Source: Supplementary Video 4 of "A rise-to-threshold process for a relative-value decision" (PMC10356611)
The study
The authors record from oviDNs, descending neurons needed for egg laying, in gravid female Drosophila melanogaster. Each fly is head-fixed and walks on a rotatable wheel carrying agarose substrates that can differ in sucrose, separated by thin plastic barriers.

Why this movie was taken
It is an example of one egg-laying event filmed during two-photon imaging. oviDNs express the calcium sensor GCaMP7f. Top left: side view of fly and wheel; a tracked dot on the wheel gives its rotation. Top middle: close-up of the fly, with coloured dots on tracked body parts (tracking included neck, ovipositor and proboscis tip). Top right: oviDN cell-body fluorescence in false colour (warmer appears to mean brighter). Below: fly position on the wheel in degrees (blue shades appear to mark the substrate) and oviDN ∆F/F, against time in seconds. A moving vertical line appears to mark the current time; fixed lines with dots appear to mark annotated behaviours, unlabelled here. ∆F/F and brain images are smoothed over 2 s. About 4,256 to 4,532 s on the axis, played at 5× speed. No scale bar.

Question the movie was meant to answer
How, if at all, does oviDN calcium change around an egg-laying event, and how does it relate to the fly's behaviour?

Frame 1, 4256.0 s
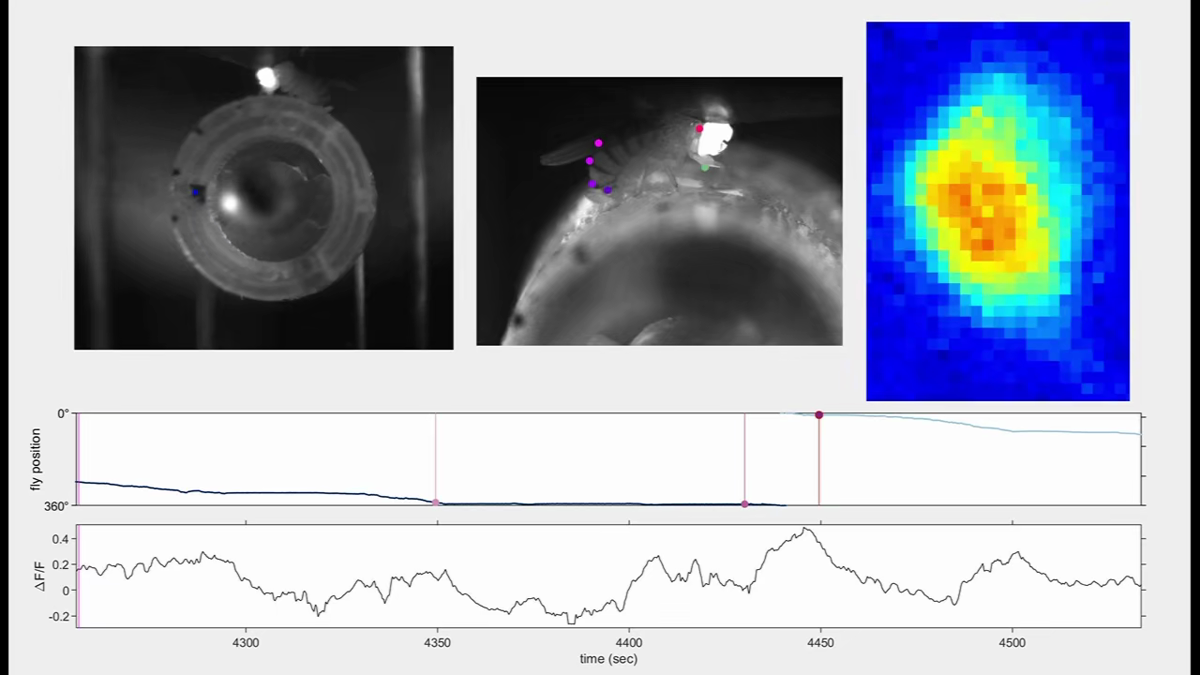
A gravid female walks slowly over agarose while one of her oviDN cell bodies is imaged. These descending neurons sit in the brain and send axons to the ventral nerve cord, where they can engage the abdominal motor circuits for egg laying. Normally an egg is ovulated from an ovary into the uterus, the female walks and samples substrates by taste with legs and proboscis, then bends her abdomen, presses the ovipositor into the surface and expels the egg. With her head fixed, she explores by turning the wheel beneath her legs. The experiment asks whether oviDN activity steps up only at deposition or changes gradually during the preceding search, as a decision signal might.

At present she stands on one substrate and her position is drifting slowly, consistent with slow walking. Whether an egg is already in her uterus cannot be seen, so this need not yet be the search. Her abdominal tip is curled forward beneath her, close to the agarose. In other work females take this posture when probing the surface and also when walking away from an egg just laid (PMC10713638), so it does not identify the phase, and no egg is evident at the ovipositor. GCaMP7f fills the soma, and ∆F/F is about 0.15, an intermediate level within a trace spanning roughly −0.25 to 0.5. Somatic calcium is an indirect, slow readout of spiking, and the 2 s smoothing hides anything faster.

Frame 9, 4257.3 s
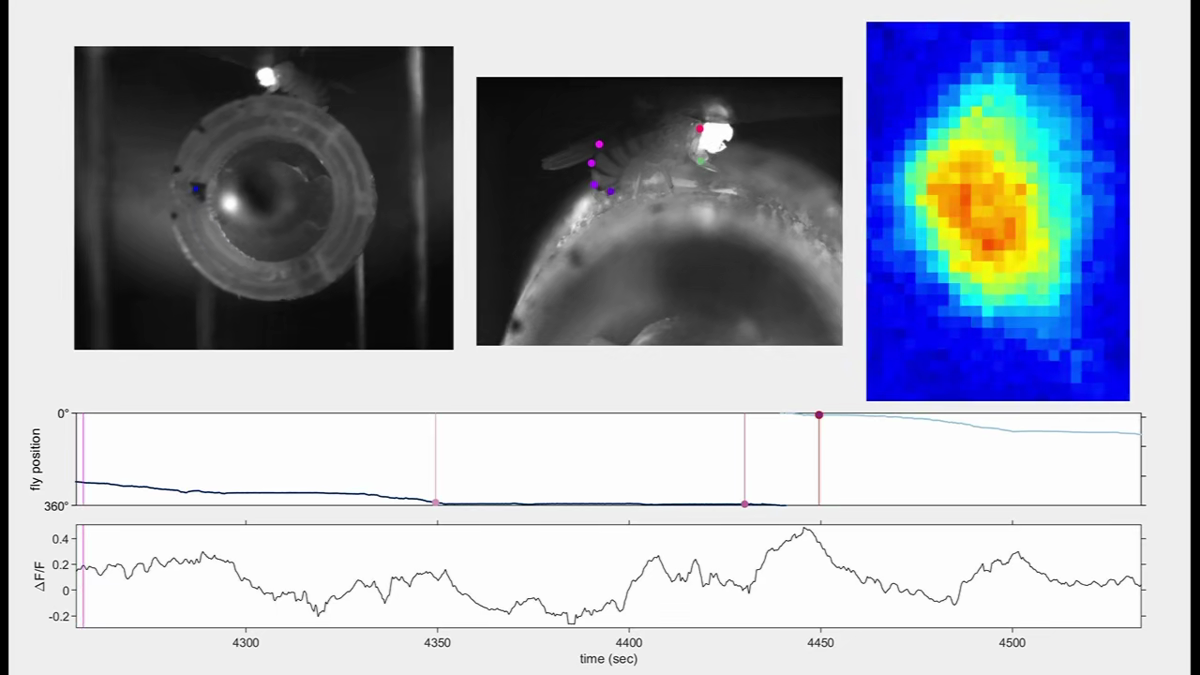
The female begins to creep forward, and nothing here shows her committing to lay. Her abdomen keeps the same downward curve, with the ovipositor near the agarose shifting no more than tracking jitter, and no egg appears. The wheel turns only about 2°, slowly at first and faster at the end, so she is walking very slowly on the same substrate. The other hint of behaviour is at her mouthparts: the point that probably marks the proboscis tip rises slightly toward the head within a second and stays there, which may be a small retraction. No clear contact with the agarose precedes it, so it cannot be called a taste.

The oviDN holds its intermediate calcium level, with ∆F/F still between about 0.15 and 0.2. A few more soma pixels reach the warmest values, but that difference is within the trace's small fluctuations. Since smoothing covers 2 s, longer than this interval, no brief response to the mouthpart movement could be resolved.

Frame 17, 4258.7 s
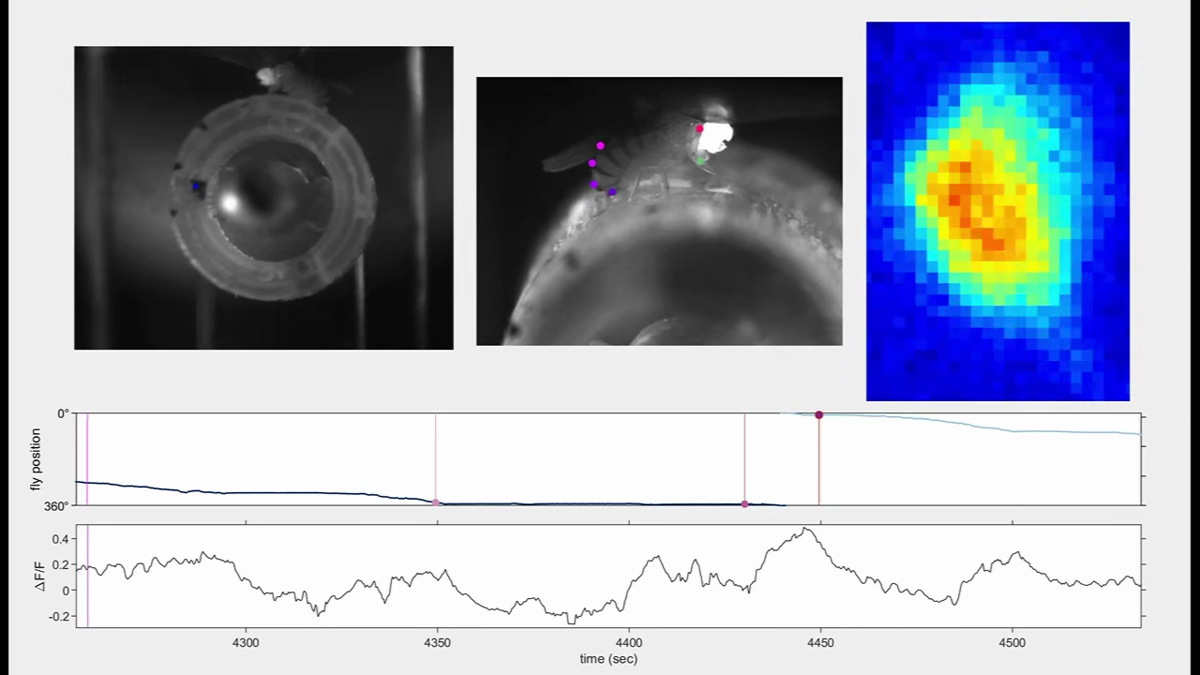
The female is walking slowly forward, without any sign of laying. In both views the wheel surface creeps from her head toward her tail, a small, steady displacement that fits her legs pushing the substrate backward beneath her fixed body. Her leg posture also changes, though individual steps cannot be followed. She remains on the same substrate, so this slow progress brings no crossing. Her abdomen keeps its downward curve, the ovipositor tip moves only marginally, and no egg appears. The proboscis stays near the head, giving no evidence of a taste.

The oviDN stays at an intermediate calcium level, with ∆F/F near 0.15 to 0.2. Its soma signal redistributes slightly among pixels without an overall rise, which is probably imaging noise. Slow walking here therefore occurs without a resolvable change in oviDN calcium, but so short an interval cannot show that the two are independent.

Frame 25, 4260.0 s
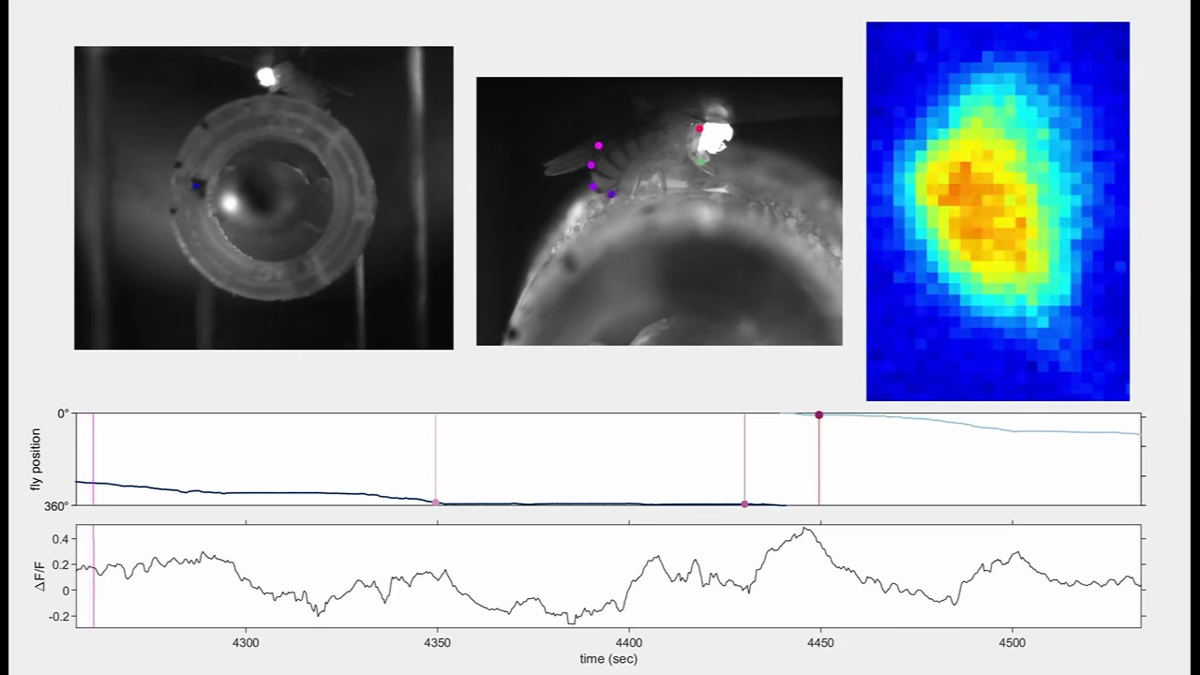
The female slows almost to a halt on the same substrate, and nothing suggests that laying is near. The agarose beneath her still creeps back a little, by about 1°, roughly half the previous advance, and it is motionless only for the last half second. Her abdomen stays curved, with the points along it and at the ovipositor sinking only slightly. No egg emerges, and her proboscis stays near her head without a visible taste.

The oviDN's calcium remains at its intermediate level, ∆F/F roughly 0.15 to 0.2. The soma loses a few of its hottest pixels while its centre becomes more even, without a clear change overall. This slowing therefore brings no resolvable oviDN change, but calcium decay and the 2 s smoothing could conceal a small one. Walking slowly in stops and starts is common in exploring flies, so this pause need not signal a decision.

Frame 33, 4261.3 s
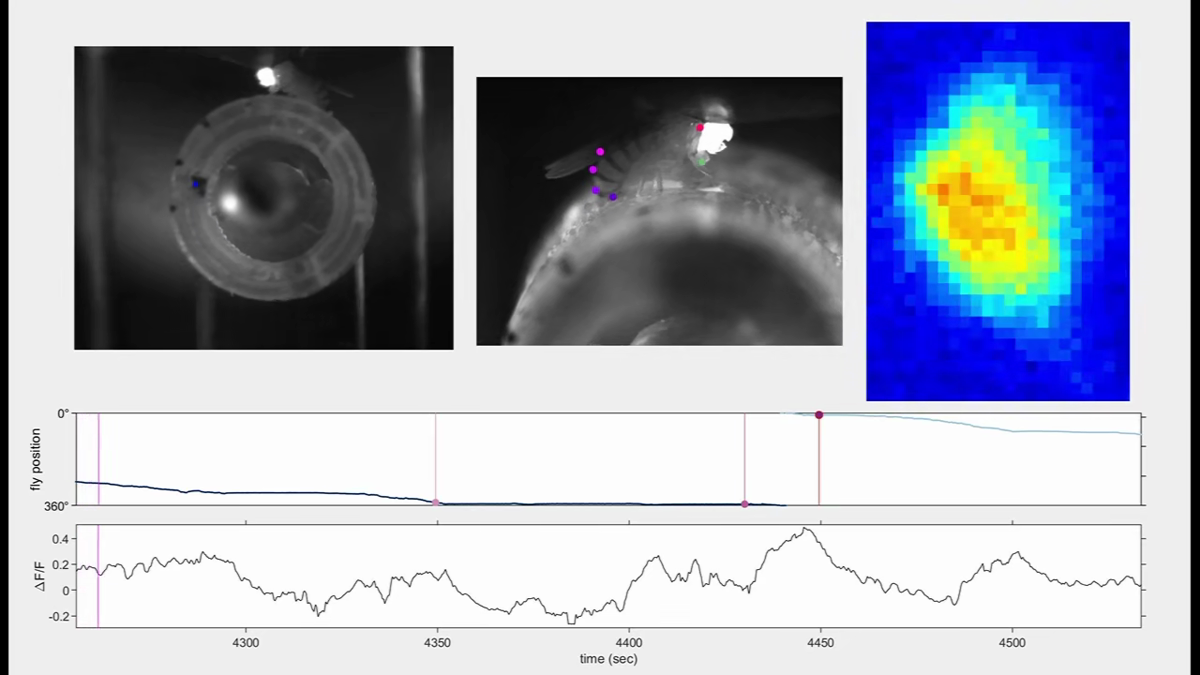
The female lowers her rear slightly toward the agarose as she creeps forward again, a small postural change rather than a recognisable egg-laying act. The wheel turns by another 1 to 2°. The tracked points along her abdomen and at the ovipositor sink together over about a second while her neck stays put. The upper abdominal points drop more than the ovipositor, so this looks less like a tighter downward curl at the tip than a settling of the whole abdomen. Her wings appear to lower too, so she may be pitching her body by flexing her legs beneath the fixed head, though abdominal muscles could also contribute. No egg appears, and her proboscis makes no clear taste.

The oviDN's calcium eases down as her abdomen sinks: the soma loses some of its warmest pixels and ∆F/F dips to about 0.12 to 0.15. That dip is no larger than others in this stretch of the trace, so it is probably ordinary fluctuation. There is at least no oviDN rise accompanying this lowering.

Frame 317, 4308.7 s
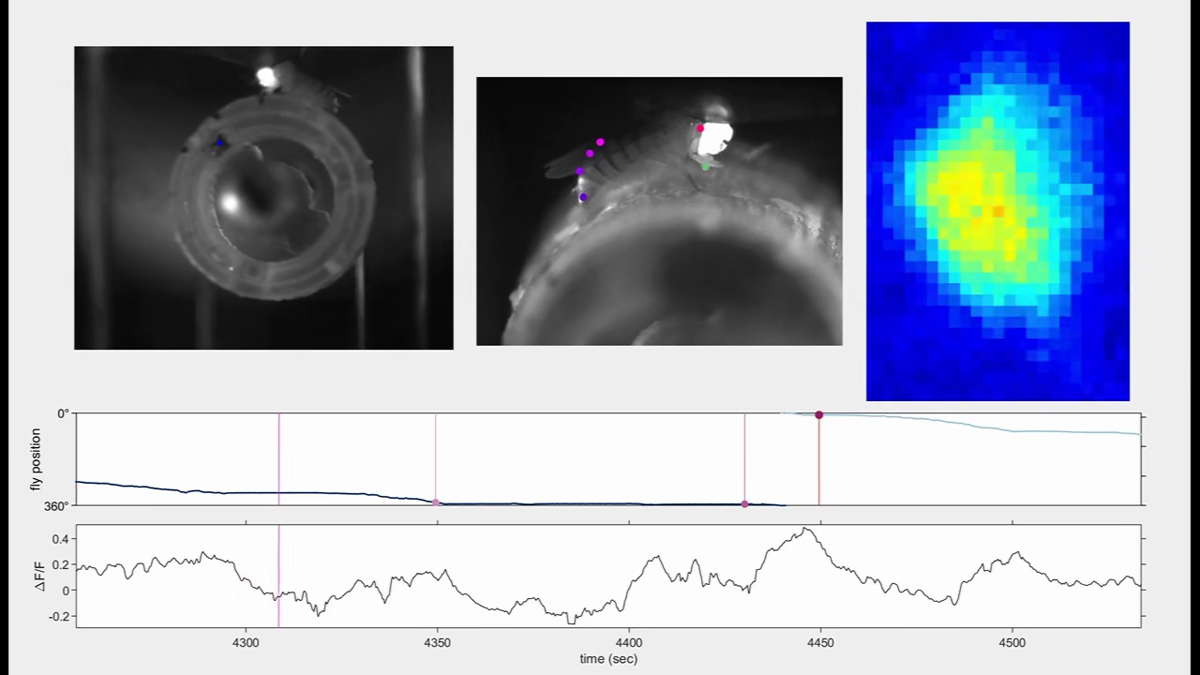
The female has walked forward on the same substrate and then stopped, and her abdomen has changed shape while her oviDN calcium has fallen. The wheel turned by roughly 40°, mostly before about 4,290 s, and her position has been flat since. Her abdominal tip uncurled by about 4,268 s as she walked, then from about 4,296 s reached farther back and down at the agarose, with a pale stretch between the last tracked points. Her neck-to-ovipositor distance is about a quarter longer than when the tip was curled. The abdomen has probably straightened and lengthened, perhaps exposing membrane between segments, and the rear lifts slightly in the last second or two. No egg is visible at the ovipositor. Pale ovals lie on the agarose ahead of her, probably eggs laid earlier.

∆F/F first climbed to almost 0.3 near 4,289 s, then fell to about −0.05 as she stood still, and the soma is correspondingly cooler. Pausing with an extended abdomen therefore does not require high oviDN calcium. In published work oviDN calcium dips during ovulation (PMC9616500), but a fall with an extended abdomen does not by itself show that an egg is entering the uterus, and no behaviour mark falls in this interval.

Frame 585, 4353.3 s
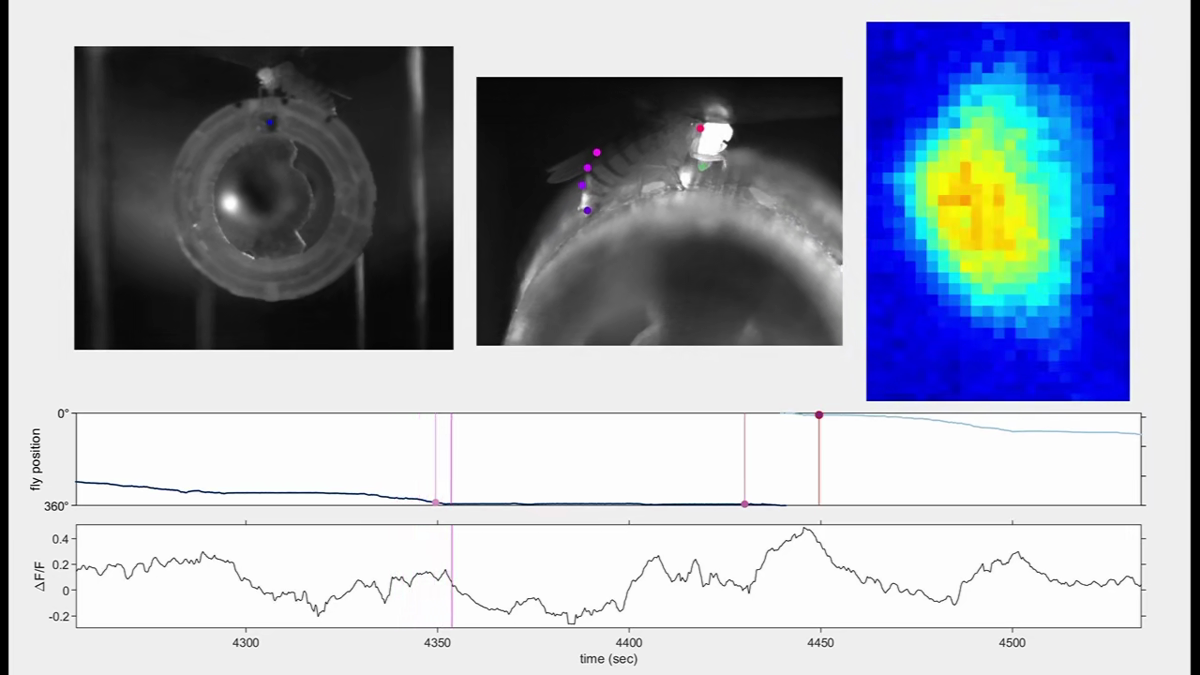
The female has curled her abdominal tip forward along the agarose for about 17 s, straightened it again, and walked to the edge of her substrate, while her oviDN calcium recovered and began to fall again. From about 4,320 to 4,337 s the tip was bent beneath her and close to the surface, as in an ovipositor probe, but no egg was left there. The wheel turned by roughly another 40°, mostly after 4,330 s. A bright edge, probably the plastic barrier lit by scattered imaging light, slid back beneath her head and halted around 4,351 s, while her position still reads as the original substrate. Her abdomen is now extended again and points steeply down. There is no clear proboscis touch.

∆F/F sank to almost −0.2 near 4,319 s, just before the curl, and was back above zero by about 4,328 s, before most of the walking. It then climbed unevenly to roughly 0.15, and has dropped to about 0.05 since she stopped, with the soma cooling to match. A full forward curl therefore took place at low to middling oviDN calcium, so a bend of this kind need not be driven by strong activity in this neuron. The behaviour mark near 4,350 s coincides with her halt. It may flag the start of ovulation, the first step of the laying cycle, but nothing visible here shows an egg moving.

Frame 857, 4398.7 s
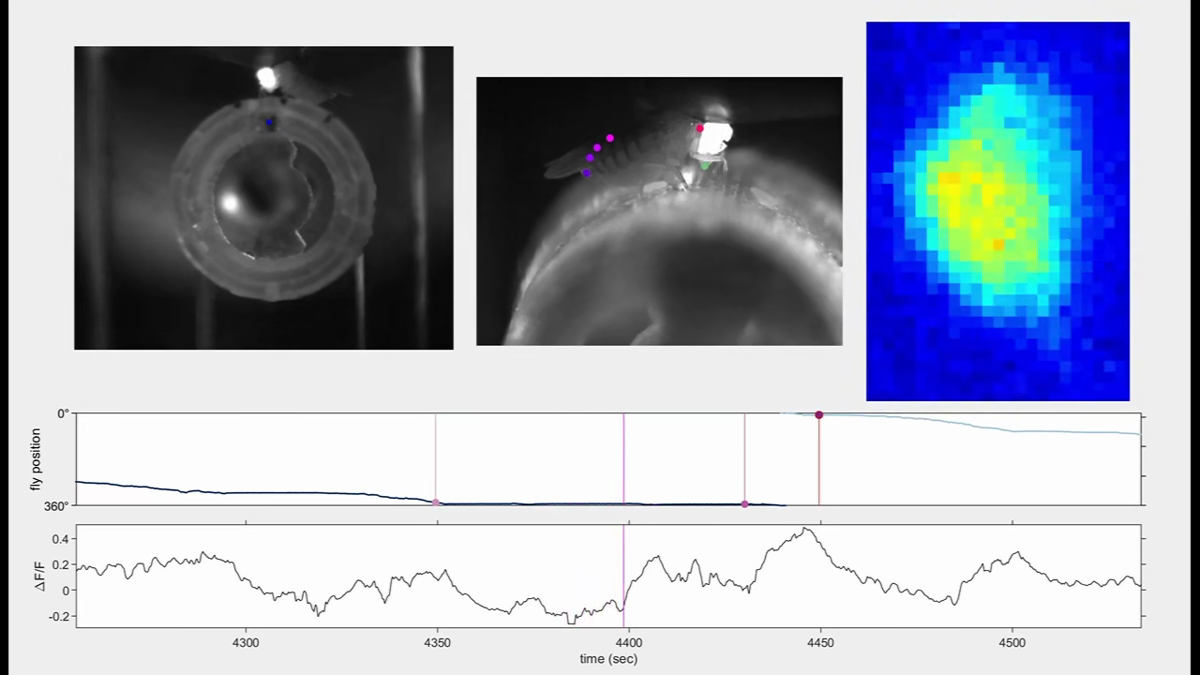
The female has stood still at the substrate edge for about 45 s, and her abdomen first stretched, then shortened and lifted, while her oviDN calcium passed through its lowest point. It reached farthest back and down at about 4,358 to 4,364 s, with pale material bulging at the tip. Within about two seconds at 4,370 s it drew up, and the tracked abdominal points have since lain closer together, roughly a third shorter overall, with the tip near her wings. Her abdominal muscles have probably contracted and telescoped the segments. No egg is visible, so this is withdrawal from the surface, not deposition.

∆F/F sank to about −0.25 near 4,385 s and partly recovered. It dipped again just before now, and the soma is only beginning to warm. In other work strong abdominal contortions at rest are taken as the time of ovulation (PMC10713638), and oviDN calcium dips during ovulation (PMC9616500). Another egg-laying example from this study shows the same shortened, lifted abdomen and low calcium between its first two behaviour marks. This sequence is therefore probably ovulation beginning near the 4,350 s mark, although the egg's passage into the uterus cannot be seen.

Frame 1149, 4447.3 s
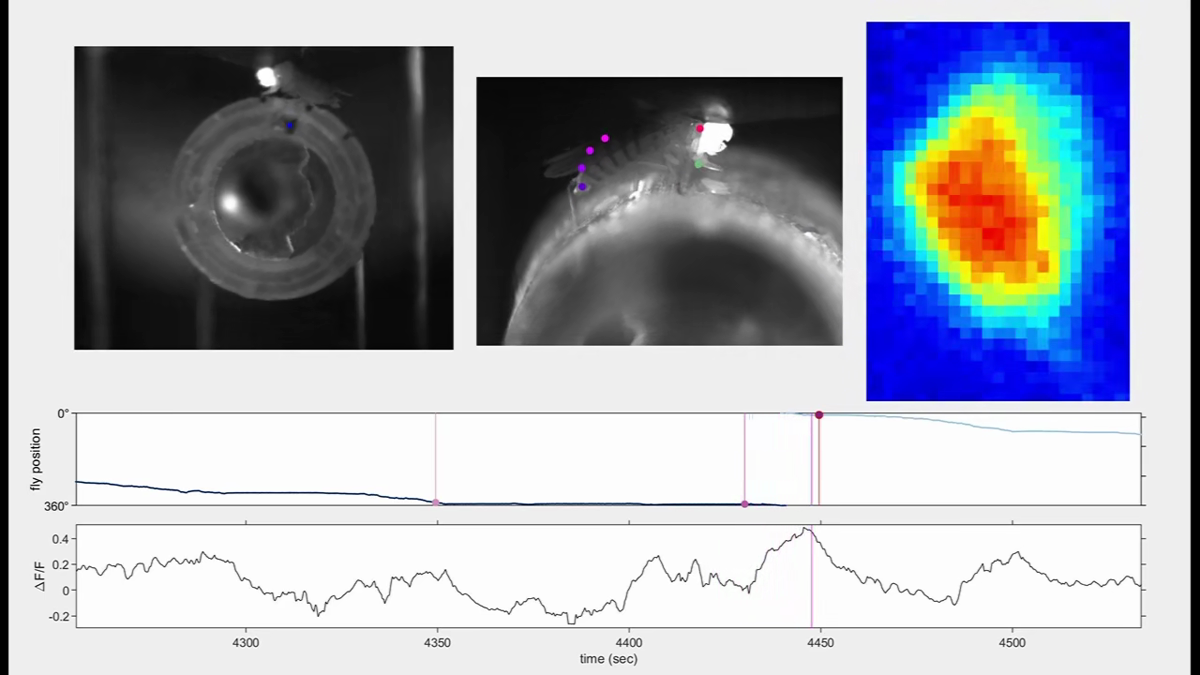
The oviDN has climbed to its highest calcium level so far as the female leaves her shortened posture, probes the agarose and crosses onto another substrate. Her abdomen stayed short and lifted until about 4,428 s, then re-extended. Near 4,432 s she briefly bent the tip down to the surface, and near 4,440 s she dipped it again less deeply. Such contacts are probably substrate sampling, which in other work precedes many depositions without an egg (PMC10244180). After the first contact a thin pale strand joins her tip region to the agarose, perhaps secretion drawn out or a hind leg. She has walked about 15° forward, and her position changes to the lighter substrate shade near 4,440 s. Her tracked abdomen is now about a third longer than when shortened, with its end pointing steeply down, and no new egg is visible.

∆F/F first rose to about 0.27 near 4,407 s, while she was still standing with a shortened abdomen, and fell back near zero. It then climbed from the 4,430 s mark to almost 0.5 near 4,446 s, and the soma is hot to match. In published work oviDN calcium fluctuates during search and crosses a threshold immediately before the final egg-laying bend (PMC9616500). This second climb fits a search beginning near 4,430 s. The rise spans about 15 s, too long for the smoothing to explain, so it is not a step at deposition.

